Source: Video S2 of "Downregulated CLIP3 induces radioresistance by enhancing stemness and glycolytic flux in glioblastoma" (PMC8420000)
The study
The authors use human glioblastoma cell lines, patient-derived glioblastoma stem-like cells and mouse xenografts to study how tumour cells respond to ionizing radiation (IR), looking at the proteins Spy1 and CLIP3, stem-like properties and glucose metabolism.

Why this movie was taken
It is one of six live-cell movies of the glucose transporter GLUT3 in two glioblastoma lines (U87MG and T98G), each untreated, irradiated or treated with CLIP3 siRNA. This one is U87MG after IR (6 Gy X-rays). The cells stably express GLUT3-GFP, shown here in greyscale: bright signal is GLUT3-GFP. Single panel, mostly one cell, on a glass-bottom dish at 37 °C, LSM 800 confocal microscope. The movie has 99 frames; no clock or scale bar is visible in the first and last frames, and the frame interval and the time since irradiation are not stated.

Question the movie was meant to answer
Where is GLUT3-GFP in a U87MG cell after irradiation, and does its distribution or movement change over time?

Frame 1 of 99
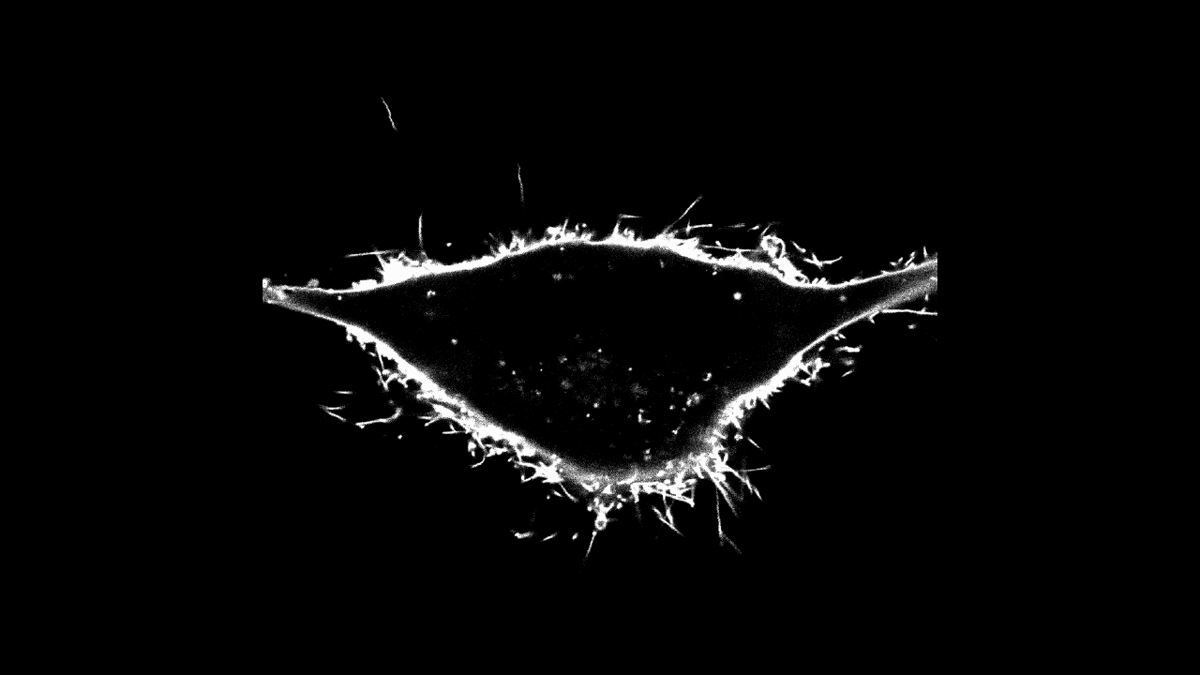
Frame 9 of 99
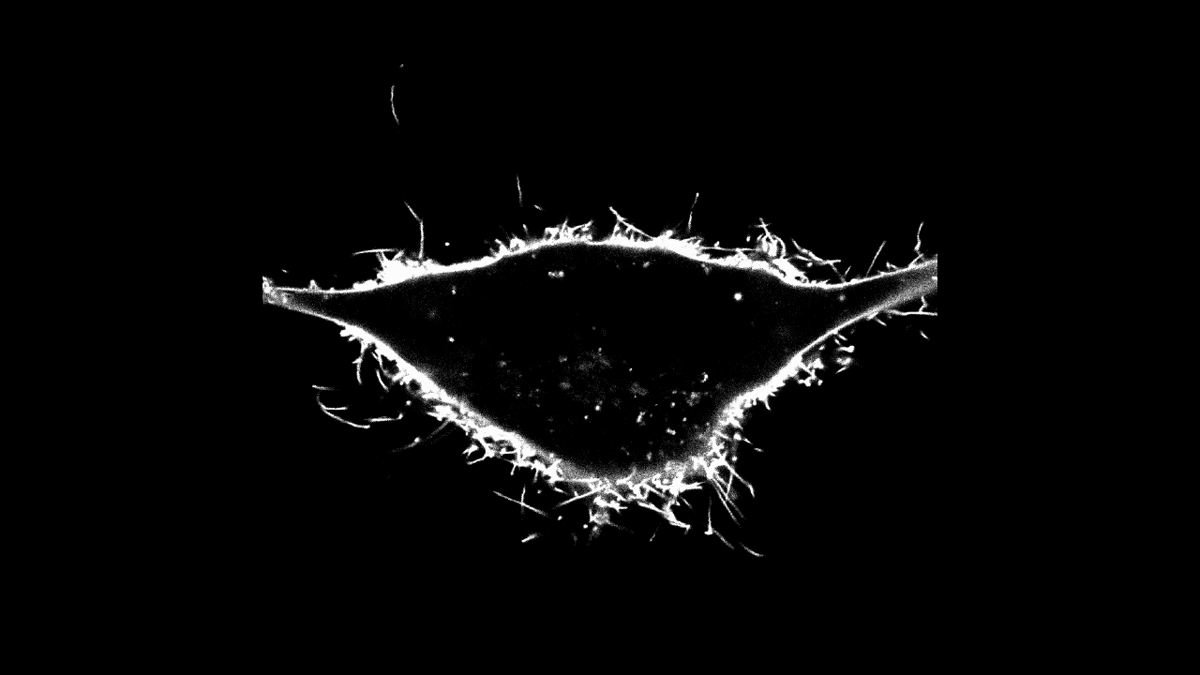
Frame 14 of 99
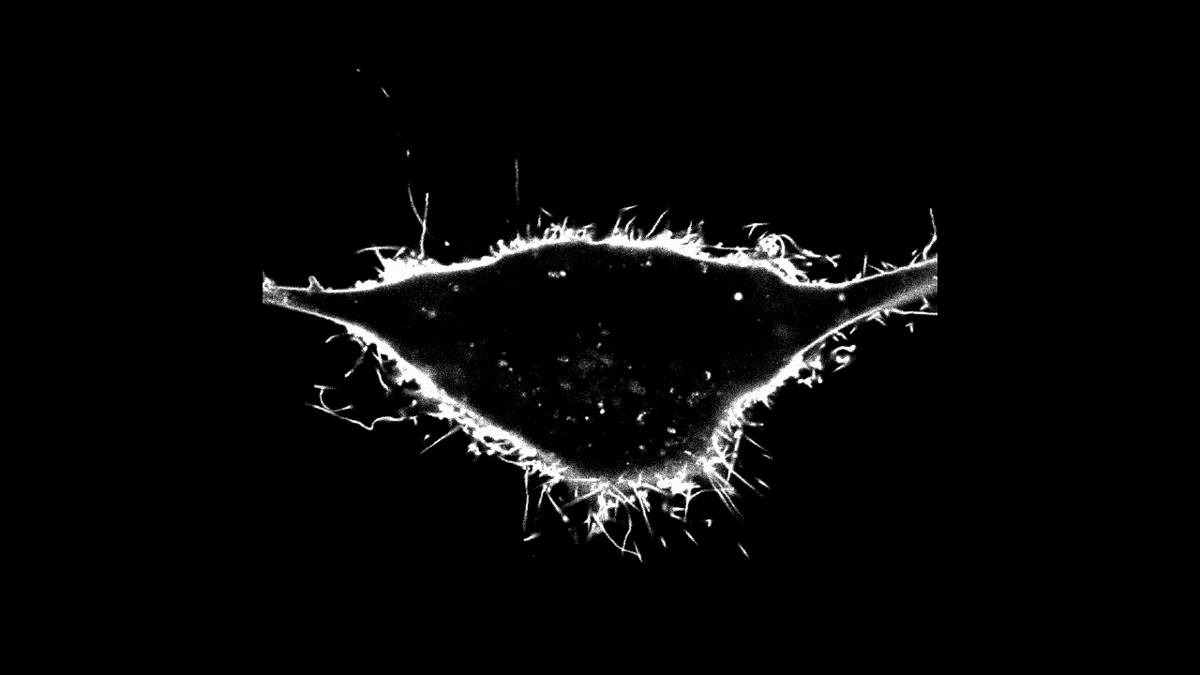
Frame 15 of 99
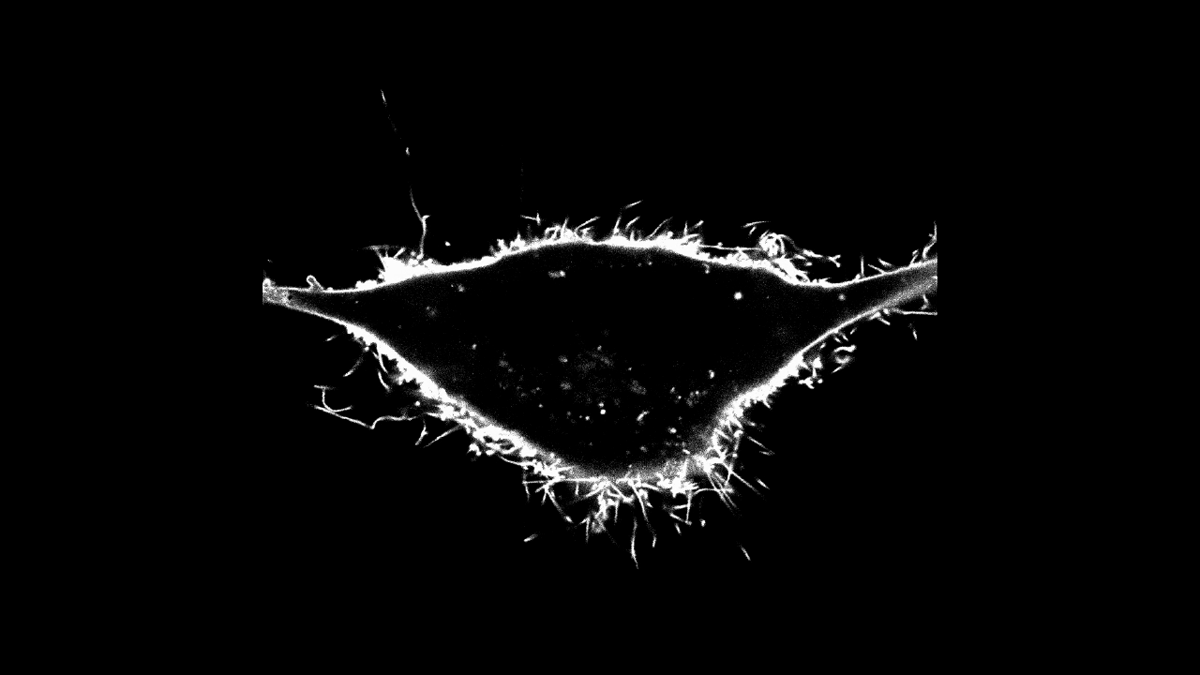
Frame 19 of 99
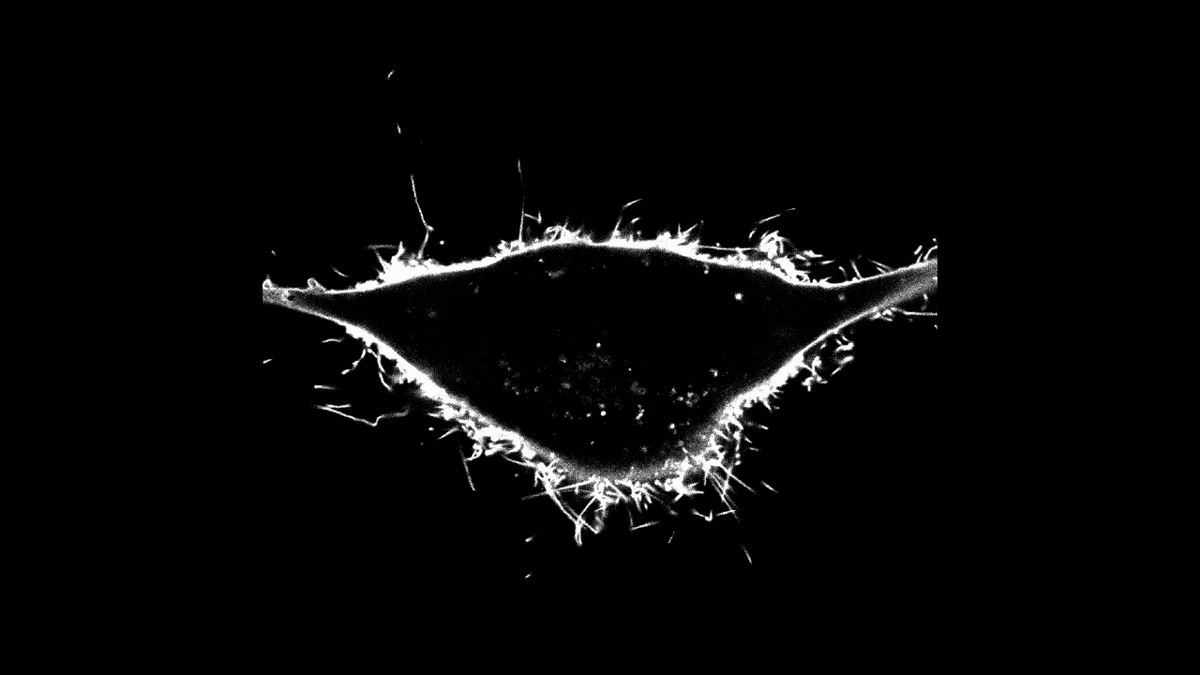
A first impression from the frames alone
A GLUT3-bearing extension, or a small group of them, occupies the same corridor for the whole movie and has no confirmed end. Pieces appear in this corridor in most sampled frames. At times they join into a sinuous or kinked thread (frames 37-40, 48, 54, 65, 70) whose reach is comparable to the depth of the cell body. The outermost pieces lie near the edge of the view (frames 9, 48, 54, 79), so the visible length is a lower limit and the tip may never be seen. The thread is repeatedly intercepted only in part, so much of it is probably not held flat on the glass. Glioma cells are known to make long membrane tubes and tunnelling nanotubes as well as filopodia. A free filopodium, a thin link to an unseen cell, and two neighbouring extensions all remain possible. A GLUT3-carrying link between cells after irradiation would be notable, but that is a guess.

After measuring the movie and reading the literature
A long cell thread swings around a hinge
In one irradiated brain-tumour cell, a broken thread coated with a glucose transporter is best read as one or two very long filopodia whose outer half swings about a fixed mid-point and probably ends freely inside the picture, rather than as a cable to another cell.

The first reader saw a broken, GLUT3-bearing thread above the cell's left shoulder through the whole movie and asked whether it could link to another cell. One plane, no scale and no actin or adhesion label mean that a true tip, a true adhesion and a radiation effect cannot be tested here.

The thread is real. After specks are removed, its outer part is seen in 93 of 99 frames, while equal windows along the same margin are empty in the outer rows. Only part is in focus at a time, with the fullest views in frames 54, 57 and 72. Its reach, about 210 px, is close to the depth of the cell body.

Two parts of the description do not hold. The thread does not run to the edge of the view: it stops about 50 px short, and the strip beyond is empty. And it behaves as if it has an end. Overlaid, the outer pieces make a fan opening away from the cell, narrowest near a fixed mid-point and widest at the rim. No frame of 99 has signal beyond 95 px from that point, and the commonest outer limit is 70-80 px. The mid-point stays as a stationary dot for frames 82-91, while over the movie the outer part wanders slowly both ways through about 90 degrees. A cable fastened to an unseen cell should be quiet at its far end; this one is most mobile there, and it curls and slackens.

The best reading is one or two very long filopodia held near mid-shaft, with a free outer half passing in and out of focus. Against it: the outer half is joined to the hinge in only 9-11 of 99 frames, it reaches 60 px in only 47, and base and tip are never fully joined. Two strands appear in 9-17 frames, depending on the setting, so the thread may be composite.

Each element is known. Filopodia sweep and buckle by twisting of their actin core (PMC8960877). Long myosin-X filopodia bend at mid-length where adhesion proteins sit (PMC5651867), the nearest result. U87 nanotubes are mostly straight, arise as cells separate, and keep the same length after 4 Gy X-rays (PMC10931022). GLUT3 marks the whole cell edge here, so its presence on the thread is expected.

None of five other movies shows a mid-shaft hinge, though untreated U87MG has one long thread. The paper's text, Fig. 4 and supplements do not mention these threads. What remains is a modest example, in one cell, of known filopodial behaviour.

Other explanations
1. Tunnelling nanotube or other link to an unseen cell (about 5%). For: U87 cells form them; the end is never seen in 3D. Against: outer pieces spread over about 100 px, are curled and slack, and have a 95 px ceiling; U87 nanotubes are described as mostly straight and formed only by cell separation.
2. Fibre from an unseen cell (about 3%). Against: its fan should converge away from this cell; this one converges towards it.
3. Two neighbouring filopodia meeting near the hinge, with no single long thread (about 10% as the full explanation; about 40% that at least two contribute within the best reading). For: two strands in 9-17 of 99 frames; fork in frame 54. Against: near-continuity in frames 54 and 72.
4. Detached fragments or debris (about 1%). Against: hinged throughout, near-continuous with the base in frames 54 and 72.
5. Display, drift or compression artefact (about 1%). Against: empty control windows, stable vesicle. Fragmentation itself is partly a display effect, since dim parts are clipped to black.
6. Radiation-specific structure: cannot tell; an untreated cell also has a long thread, shorter in pixels and without the hinge.

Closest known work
Nearest: PMC5651867 (opened): myosin-X filopodia elongate in successive cycles with sharp turns; long ones bend at mid-length with vinculin and integrin-beta1 at the bend. Same: long filopodium with a fixed mid-shaft point. Differs: no GLUT3 or irradiation; segments about 2.4 um; swinging of the outer half is not what they measure.
PMC8960877 (opened): free filopodial tips sweep, rotate and buckle by twist of the actin core. Same: sweeping and bending. Differs: pivot at the cell base, actin label, 3D tracking.
PMC10931022 (opened): U87 nanotubes average 44 um, mostly straight, formed only by cell movement; length and lifetime unchanged after 4 Gy X-rays. Differs: connected pairs only.
PMC7509401 (opened): alpha-irradiated U87 cells network through nanotubes sooner; filopodial growth suggested, not shown.
PMC4297405 (abstract only): GLUT3 is a Rab11-dependent cargo in neurons.
Left as new: only the combination, a GLUT3-coated long filopodium in one irradiated U87MG cell with an outer half swinging about a mid-shaft point.

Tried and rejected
A protrusion-reach comparison over six movies was dropped: body masks failed with several cells, debris or cut-off cells (S1, S4, S5) and pixel size is unknown. The raw numbers were S2 max 199 px, S1 250, S3 83, S4 279, S5 339, S6 88; S1, S4 and S5 values exceed S2 but include other cells or debris. Without scale, none is evidence for or against a radiation effect. The automatic top-row trace of S1 became noise-limited, so I rely on its picture. Polyline lengths in a check (172-285 px) are inflated by averaging strands per row and not used. Fig. 4F could not be matched to frames, so no speeds are given. Hinge-dot presence over all frames was 58 of 99, so the static point is not always in focus.

